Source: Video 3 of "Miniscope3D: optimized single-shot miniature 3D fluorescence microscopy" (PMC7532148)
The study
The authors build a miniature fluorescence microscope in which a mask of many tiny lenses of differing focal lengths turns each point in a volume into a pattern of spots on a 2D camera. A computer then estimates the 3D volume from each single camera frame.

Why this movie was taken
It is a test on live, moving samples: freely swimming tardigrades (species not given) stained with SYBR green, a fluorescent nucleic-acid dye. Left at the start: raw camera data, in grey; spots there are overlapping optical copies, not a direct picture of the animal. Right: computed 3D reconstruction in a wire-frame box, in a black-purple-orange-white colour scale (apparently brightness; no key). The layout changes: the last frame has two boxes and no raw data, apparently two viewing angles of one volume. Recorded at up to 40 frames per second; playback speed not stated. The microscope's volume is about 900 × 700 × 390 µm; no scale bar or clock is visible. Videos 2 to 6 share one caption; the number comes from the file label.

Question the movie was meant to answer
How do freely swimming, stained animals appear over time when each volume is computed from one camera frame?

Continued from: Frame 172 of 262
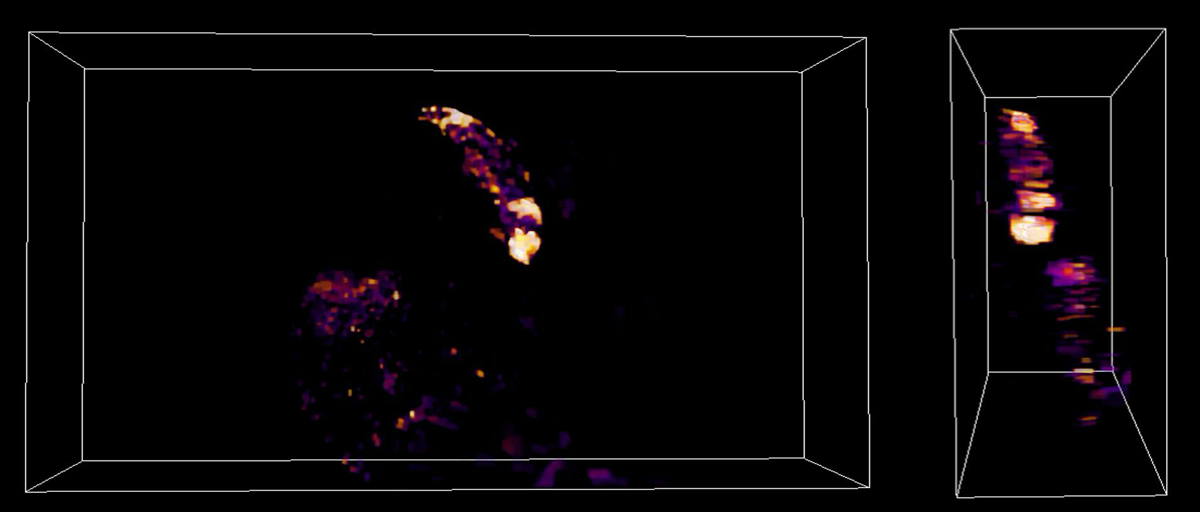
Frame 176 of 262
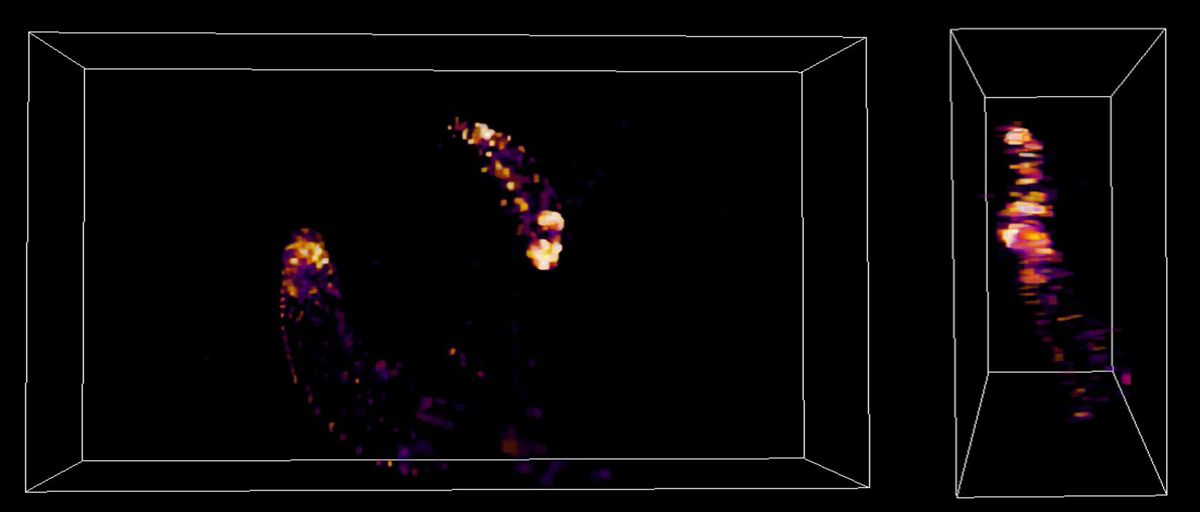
The second tardigrade swings its densely stained end away from its neighbour and settles into an open C. The broad smear at frame 172 gathers into a tilted cap at 173 and shifts further outward by 174. It blurs again at 175, then sharpens at 176 as the end rises slightly and returns inward. These bursts suggest quick bending by alternating body-wall muscles, followed by slower movement. The row of points reappears along the outer flank, as expected of epidermal nuclei carried with the body wall.

This end also moves in depth until it overlaps its neighbour's level by 174–176, while the trunk slopes away behind it, so the animal bends or pitches in three dimensions. I earlier used depth separation to argue against contact; that no longer holds, although a clear sideways gap remains here.

The first tardigrade shifts slowly as a whole, its far-end hook opening slightly. Its terminal clump looks lobed, which fits several packed cells or food particles.

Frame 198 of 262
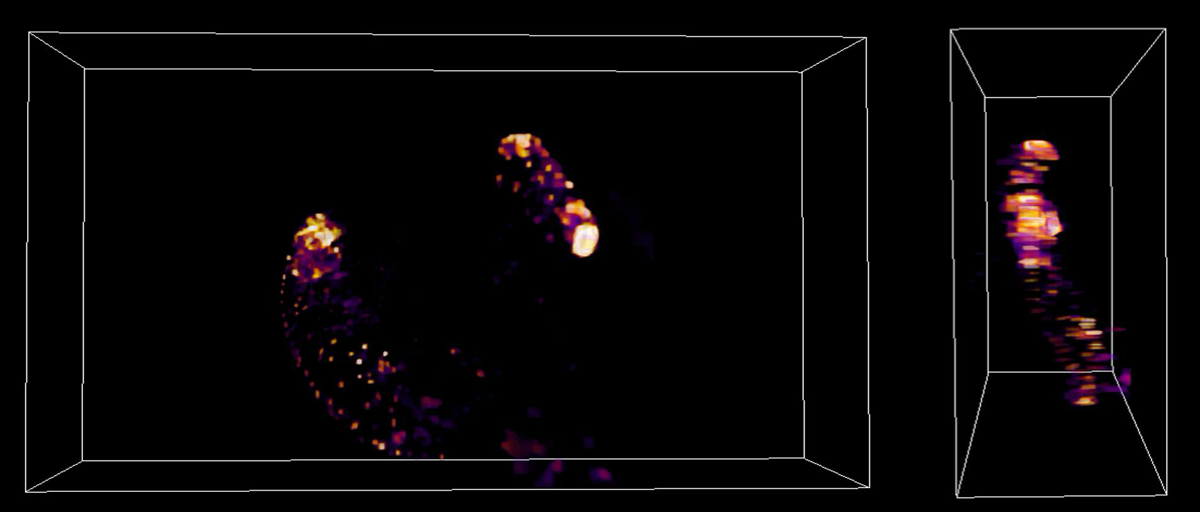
The second tardigrade swings and draws back its densely stained end while the trunk behind serves as a nearly steady base. The end extends toward its neighbour by frame 180, swings away by 183, withdraws low and smeared through 187–191, then re-extends by 198. In the side view the withdrawal is also a tilt in depth, so some shortening is only apparent. Alternating body-wall muscles probably aim this end, with body-fluid pressure helping it re-extend. The trunk's points sharpen into an evenly spaced array across its surface and largely keep their arrangement as the end moves, further favouring epidermal nuclei over drifting storage cells. The repeated probing suits a head but remains unproven.

The first tardigrade drifts slowly and looks shorter and straighter by 194–198. Its terminal clump holds a dark centre from 180 to 191, then closes over, so it may be stained tissue or food around an unstained core, viewed differently as the body rolls. Solidly packed cells, suggested earlier, now seem less likely, although reconstruction could create a ring.

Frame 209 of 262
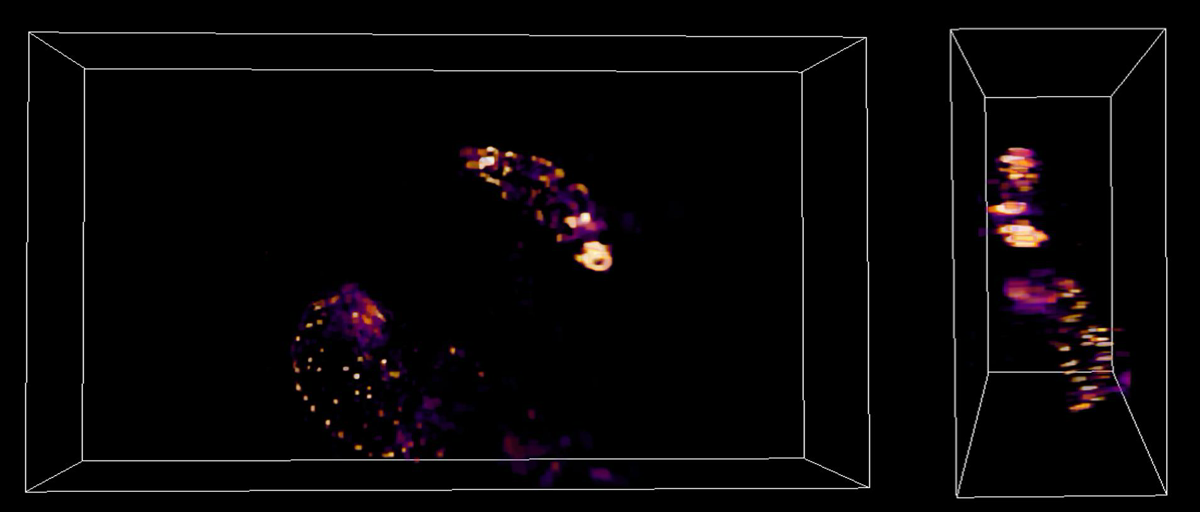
The second tardigrade sweeps its densely stained end toward its neighbour, then folds it down against its own trunk. This replays the approach and inward curl seen before the restart. The end smears at frame 200, sharpens at 201–203 as it tilts inward, hooks over at 205, blurs at 207 and is tucked low by 209. The side view shows it crossing in depth away from the trunk as it folds, so the curl is also a twist or pitch, probably from body-wall muscles shortening obliquely. The trunk's nuclei keep an even spacing around a rounder outline, as expected if the body wall bends without its cells rearranging.

The end starts at its neighbour's depth (200–203) but is then well to one side of it. As it swings closest (205–207) it has moved partly off that depth, with a gap of roughly one trunk width still separating the bodies in the front view. It returns to a similar depth only while retreating (208–209). The animals are therefore never close in both directions at once, which makes contact unlikely.

The first tardigrade straightens its far end into a longer arc. The dark centre of its terminal clump reopens by 207–209, supporting a hollow or unstained core seen at changing angles.

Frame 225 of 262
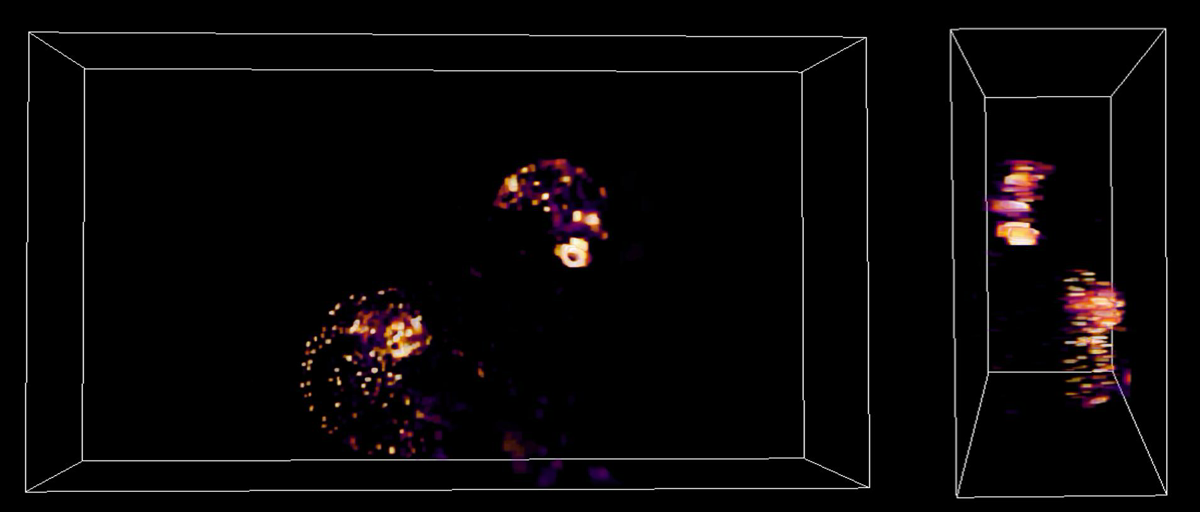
The second tardigrade first keeps its densely stained end folded across the trunk in depth, then flicks it over to the trunk's own level. Through frames 212–217 that end is a dim smear on the inner side of the trunk, and the side view shows the body arching over toward the neighbour's depth. At 220 it blurs broadly upward as it crosses back, and by 222–225 it settles into a tight curl of crisp, crowded points, probably nuclei. Oblique body-wall muscles probably relax and shorten in turn to twist the end across. The flick that preceded the held curl before the restart was therefore a rapid reorientation in depth, which also explains the end's earlier dimming.

The first tardigrade hooks its far end quickly, within about two frames by 212, then holds it, probably by sustained muscle shortening on the inner side. Its depth changes little and the terminal clump's dark centre stays open, favouring regional bending over whole-body rolling. A gap remains between the animals.

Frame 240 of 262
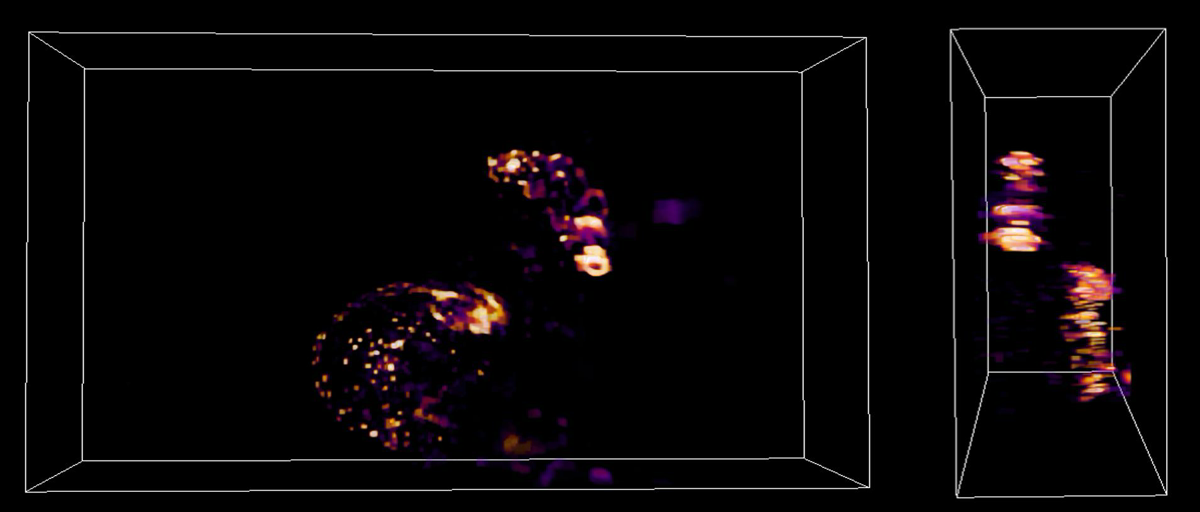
The second tardigrade holds its curl through about frame 235, then springs its densely stained end out toward its neighbour by 240. This replays the hold and burst described before the restart. At 237 nuclei in the upper trunk as well as the dense end are drawn into parallel oblique streaks, as expected if they moved together during one exposure. By 240 the lower trunk's points are crisp again, while the end is still smeared along its curve. The trunk also shifts slightly toward the neighbour, so it is not a completely fixed base. Body-wall muscles on the concave side probably relax as opposing muscles and body-fluid pressure extend the end. Its depth changes little, favouring unbending over another twist.

The first tardigrade keeps its hook until 235, then opens its far end by 240. The near-simultaneous extensions could reflect coincidence or a shared water disturbance; a jolt of the whole sample is less likely, because the small stationary points nearby do not shift. Gaps sideways and in depth argue against touch.

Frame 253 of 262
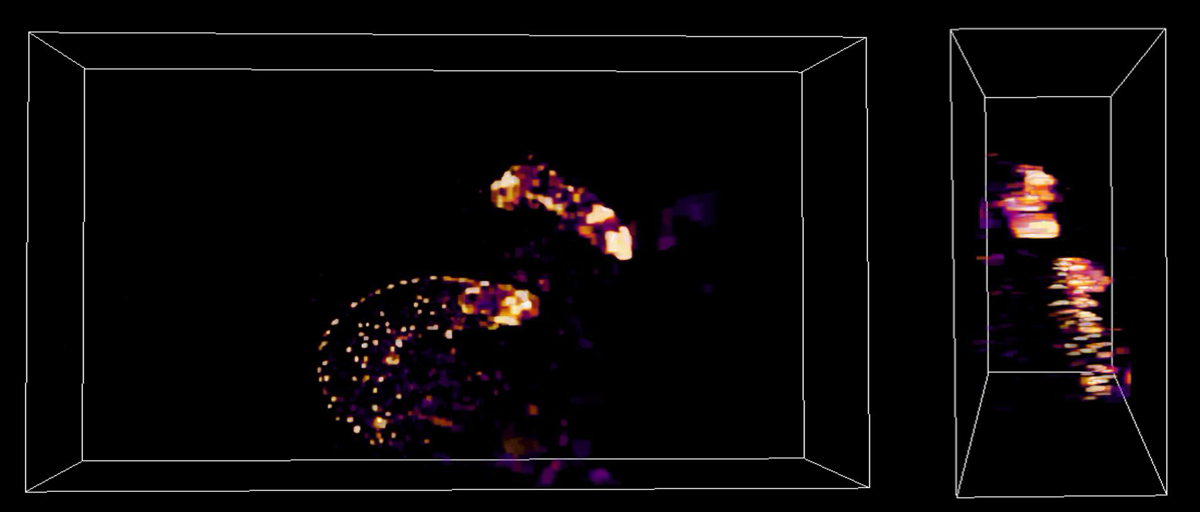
The second tardigrade brakes after its burst and holds an open C. Its densely stained end advances quickly until about frame 242, then only creeps outward. As movement slows, the smear resolves into packed points, probably nuclei, and the row along the outer curve sharpens into an evenly spaced line that keeps its order. Body-wall muscles on both sides probably now balance against body-fluid pressure to hold this pose.

The first tardigrade does more than unbend. Between 244 and 247 its trunk narrows, the terminal clump's dark centre closes, and the clumped end shifts in depth toward its neighbour's level, so it probably rolls or tilts. By 253 the clumped end swings outward and the far end bends down, flattening the arc as the body spreads across more depth. The animals' depths now nearly meet, but a sideways gap of more than one trunk width remains, so there is still no evidence of contact.

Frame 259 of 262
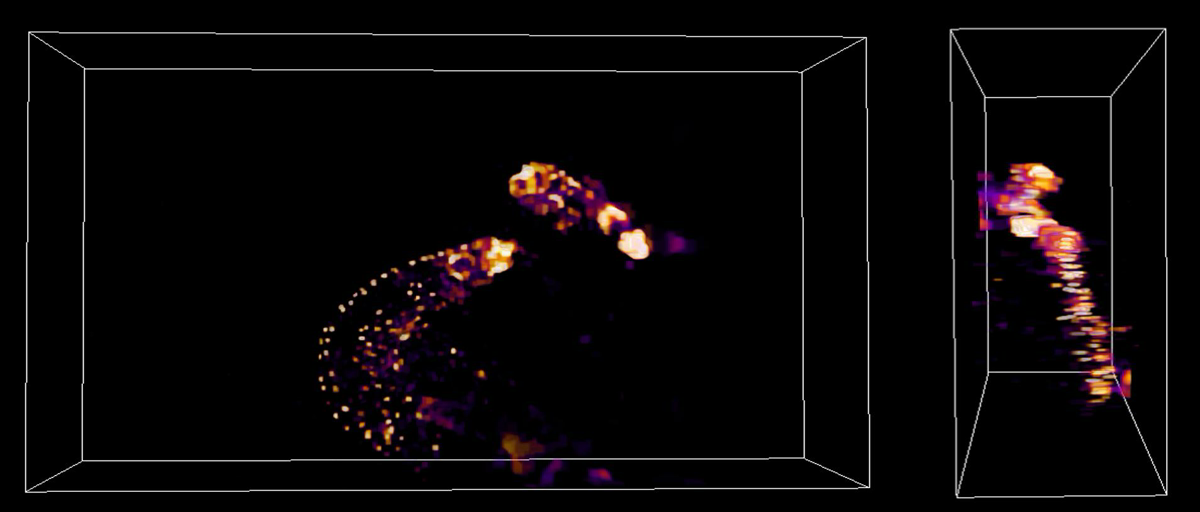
The second tardigrade breaks its open C with another quick flick toward its neighbour. Its densely stained end keeps almost the same pose through frame 257, smears as it swings across at 258, and is sharp again by 259. The pattern resembles its earlier burst: balanced body-wall muscles hold a posture, then those on the outer side probably shorten as the inner ones relax, straightening the front of the curve. The outer row of points keeps its order while the lower trunk shifts little, as expected if epidermal nuclei ride on a bending wall.

The first tardigrade creeps outward, then its mid-trunk also smears at 258 and its clumped end lies straighter by 259. Moving in the same frame could be coincidence, or water pushed by the neighbour. The side view now shows the animals touching or overlapping in outline, so depth no longer separates them clearly, but the front view still shows a gap. Contact therefore remains unsupported.

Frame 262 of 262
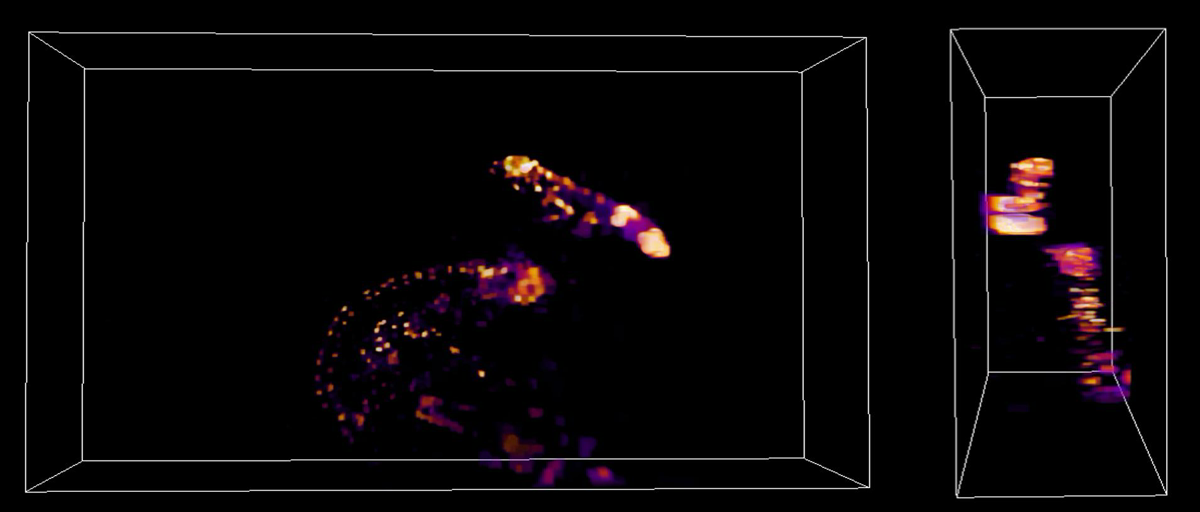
The second tardigrade carries its dense end past its neighbour and back down, stretching the open C forward. That end smears at frame 260, regathers at 261 and by 262 lies lower and further out as a ring around a dim centre. This fits a quick one-sided contraction of body-wall muscles, then a slower extension against the body fluid. Behind it, two roughly parallel rows of points now follow the outer curve, while points across the lower trunk dim. The trunk probably also rolls, bringing another line of epidermal nuclei into view. The two fixed points nearby still do not follow, again suggesting debris or error.

The first tardigrade's paired clumps move outward with similar spacing as its body becomes longer and thinner, so it probably extends and rolls. The animals are nearest at about 260, when less than one trunk width separates them in the front view and their outlines still overlap in the side view. The clumps then shift away from the neighbour's depth, and by 262 a clear gap replaces the overlap. The movie ends with close passes but no demonstrated contact.

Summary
Tardigrades in general bend when body-wall muscles shorten against a pressurised, fluid-filled cavity. That mechanism probably drove the movements here, though no muscles or legs were resolved. The first tardigrade opened from a curl into an arc by frame 23, hooked again at 60–63, straightened and probably rolled by 95–100, and left the imaged volume by 143. The second came in from below over frames 3–20, swept its densely stained end toward its neighbour (39–56), folded and twisted inward (57–72), held the curl to about 86, opened (87–100), reached (108–111), and curled again (112–150). The raw glow on its side fell by nearly half by 121 and stayed low, so part of it probably turned away or left the well-imaged range.

At frame 151 the recording restarts: frames 151–262 replay frames 1–112 from two viewing angles, so they add depth but no new behaviour. The replay showed real unbending of the first animal (151–162), bending of the second in depth as well as sideways (174–225), and a long-held curl released in a burst (235–240). It stops in mid-reach; the latest state recorded is frame 150, with the second animal curled alone. The animals passed within about a trunk width (206) and less (258–261), but contact was never demonstrated. The clock rate is unknown, so times are frame numbers only.

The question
Partly answered. Stained tardigrades appear as flexible bodies made of bright points, probably nuclei, plus denser clumps, and their posture can be followed from frame to frame. Slow or held poses are clearest: 170, 209 and 253 show separate points, ordered rows and body curvature, while the side view separates the animals in depth. Fast swings smear or nearly erase tissue (118–121, 172, 240), and signal weakens near the volume's limits (140–143). Brightness is not a reliable measure of stain: stationary points brighten while the raw glow falls, and at 150 they fade together with the trunk. Legs, mouthparts and internal organs cannot be identified, and depth is less sharp than lateral position. With no independent view of the same animals, the movie cannot show how accurate the reconstruction is.

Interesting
1. The second animal's outer points keep an even, ordered row while its trunk bends (51–56, 209, 253, 262). They are probably epidermal nuclei anchored in the body wall, perhaps in a reproducible pattern. I am fairly confident. Confocal imaging of fixed animals with nuclear and membrane labels would test this, as would comparing maps between individuals.

2. The first animal's paired clumps keep similar spacing, and the terminal one shows a dark centre that opens and closes (180–198, 207–247). They could be gut contents, including self-fluorescent algae [PMC11946113], or gonad tissue around an unstained core, turning with the body; reconstruction could also make a ring. My confidence is low. Comparing fed and starved animals, unstained animals, and confocal stacks would help.

3. The second animal holds postures, then flicks, and both animals move together near 240 and 258 (the same two events as 90 and 108). Bursts could be searching or escape; the coincidence could be water disturbance or chance. A jolt of the sample is less likely, because the stationary points nearby do not shift. The bursts are fairly certain, any coupling very uncertain. Long recordings of single and paired animals with tracer beads would test both.

